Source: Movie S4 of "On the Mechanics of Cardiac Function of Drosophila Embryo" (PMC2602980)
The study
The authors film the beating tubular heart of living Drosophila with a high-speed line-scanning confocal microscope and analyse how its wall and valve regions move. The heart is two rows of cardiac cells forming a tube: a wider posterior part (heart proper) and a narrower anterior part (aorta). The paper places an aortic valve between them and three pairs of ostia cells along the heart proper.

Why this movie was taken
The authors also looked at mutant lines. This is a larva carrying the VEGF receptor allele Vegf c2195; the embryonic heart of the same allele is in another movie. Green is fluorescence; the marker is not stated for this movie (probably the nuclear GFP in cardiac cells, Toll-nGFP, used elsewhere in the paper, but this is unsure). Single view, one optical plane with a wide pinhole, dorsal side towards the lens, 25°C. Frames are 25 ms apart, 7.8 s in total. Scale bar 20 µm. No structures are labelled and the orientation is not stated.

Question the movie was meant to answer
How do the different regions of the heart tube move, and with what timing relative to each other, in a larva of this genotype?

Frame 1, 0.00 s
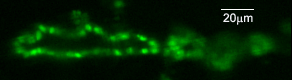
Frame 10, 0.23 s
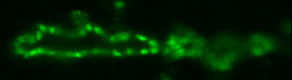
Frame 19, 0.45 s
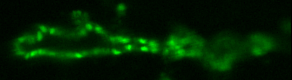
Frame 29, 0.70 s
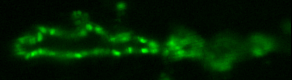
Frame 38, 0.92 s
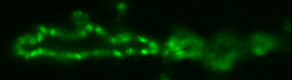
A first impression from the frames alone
First beat contracts the narrow segment alone while the wide chamber swells slightly. Seen: at 0.42-0.65 s the two rows of cardiac cells in the narrow segment nearly meet, but the wide chamber keeps its diastolic outline and its far end stays closed. My notes put the chamber's swelling near the segment at about 0.7 µm. All eight later beats narrow the chamber. The far end moves only in beats where the chamber contracts, which argues that the chamber failed to contract rather than contracting out of view. Known: fly cardiomyocytes are coupled by gap junctions, and a beat normally spreads along the tube. Inference: intermittent conduction block at the segment/chamber junction, or a segment able to pace itself. Passive filling of the chamber would explain the swelling.

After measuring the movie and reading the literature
Fly larva heart drops one main-chamber beat
In 1 of 9 beats filmed in one fly larva with a mutated VEGF receptor, the narrow part of the heart squeezed while the main chamber stayed relaxed and bulged slightly, and at the next beat the chamber joined in unusually late.

What is missing comes first: no voltage, calcium or flow signal, no control larva, and one event. The cause and any link to the genotype are therefore untested.

The larval fly heart is a tube of muscle cells, and control larvae usually beat in a wave from the rear (PMC3003684). In this VEGF-receptor mutant larva, 1 of 9 beats, the first, squeezes only the narrow segment beside the wide chamber. The segment's rows close by about 5.8 µm, its largest squeeze, and the chamber does not narrow. It widens by 0.7-1.0 µm; in its middle stretch both walls move outward, although nearer the segment part of this is a shift and some of the widening persists. In 8 of 8 later beats the chamber narrows by 2.5-4.6 µm in the same plane. The far end moves a little in beat 1, much less than later. The observation holds.

The chamber follows the segment by 130 ms in beat 2, and by -2 to 75 ms in beats 3-9. The segment leads in 7 of 8. The two keep the same irregular intervals (r=0.93, p=0.003), so they are coupled from beat 2 on. I read beat 1 as failed spread from segment to chamber, at about 60%.

Three results count against a simple version. After a missed beat, a tired junction should conduct fastest, yet this lag is the longest. The apparent shortening of the lag is not significant without beat 2 (p=0.18). Beat 6 has no lag. A junction slow to start, or two pacemakers locking together as filming began, remain open. A chamber excited without contracting is also not excluded. The bulge fits backward filling, but that is inference.

The other movies are all embryos, and none shows the event: 0 of 5 beats in the mutant, 0 of 6 in the normal one; detector hits in the actin-GFP embryo coincide with chamber motion.

The paper reports reversed order in this mutant, including the larva, but no dropped beat or changing lag in its text or in Figs 1-4 and S1. Fly heart regions beating out of step, ascribed to partial conduction block, are known in adults of other genotypes (PMC6908436). A 2026 paper finds Pvr is needed for valve cells at the aorta/chamber boundary (PMC13156796), which makes a weak junction plausible and no more. What remains new is one dropped chamber beat with a late next beat in this larva: a new case of a known kind.

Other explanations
1) Two pacemakers, uncoupled at the start and locking from beat 2: about 22%. For: beat 1 alone, beat 2 latest, beat 6 near zero lag. Against: matched intervals from beat 2 on, which test only the time after locking. 2) Chamber excited but too weak to contract: about 10%. For: no calcium signal to exclude it. Against: full-size contraction one beat later. 3) Chamber refractory after a contraction before frame 1: about 5%; strictly a cause of block. Against: chamber still and wide in frames 1-13, and long lag after rest. 4) Out-of-plane contraction, focus or drift: about 3%. For: single plane, about 1 px drift, and part of the wall motion is a shift. Against: same plane shows narrowing in 8 of 8 later beats; chamber-region brightness changes only about 5%; wide pinhole. 5) Segment is a valve moved passively: unlikely, as it closes with no chamber motion to drive it; whether tissue further right drives it cannot be seen, being out of focus.

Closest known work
Nearest: PMC6908436 (opened at passages): adult flies with Mbl knockdown, Bru-3 or straightjacket overexpression have adjacent heart segments beating at different rates, ascribed to partial conduction block; a non-beating A4 segment lacked calcium peaks. Same: one region beats without its neighbour. Different: adult, other genes, other site. PMC3003684 (opened): control larvae beat in waves from the rear; 13 of 60 had spells of lengthwise shortening that seemed to start at the front; pauses occur; reversals cited to Rizki. Different: no segment beat with a silent chamber described in what I read. PMC13156796 (opened at passages): Pvr and Pvf2 needed for larval valve cells at the aorta/chamber boundary; no beat timing in the passages read. PMC11925464 (opened at passages): malformed valve cells lower output, and one knockdown raises arrhythmia. PMC2602980 is the source. Left as new: one dropped chamber beat with a late following beat, in this genotype and stage.

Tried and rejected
Steady shortening of the lag as recovery: not supported once beat 2 is left out (p=0.18). Wenckebach-type fatigue: the wrong direction, since the lag is longest after the dropped beat. Free-running rhythms after beat 2: P about 0.001. Whole-trace cross-correlation does show the segment leading by 1 frame in beats 2-9, too coarse to use for single beats. Tip darkness as an opening measure: unstable. S2 detector hits: false positives. Repeated frames: none. Blurred tissue right of the segment: signal too weak to tell whether the segment itself starts the beat. Searches that gave nothing closer: checks.

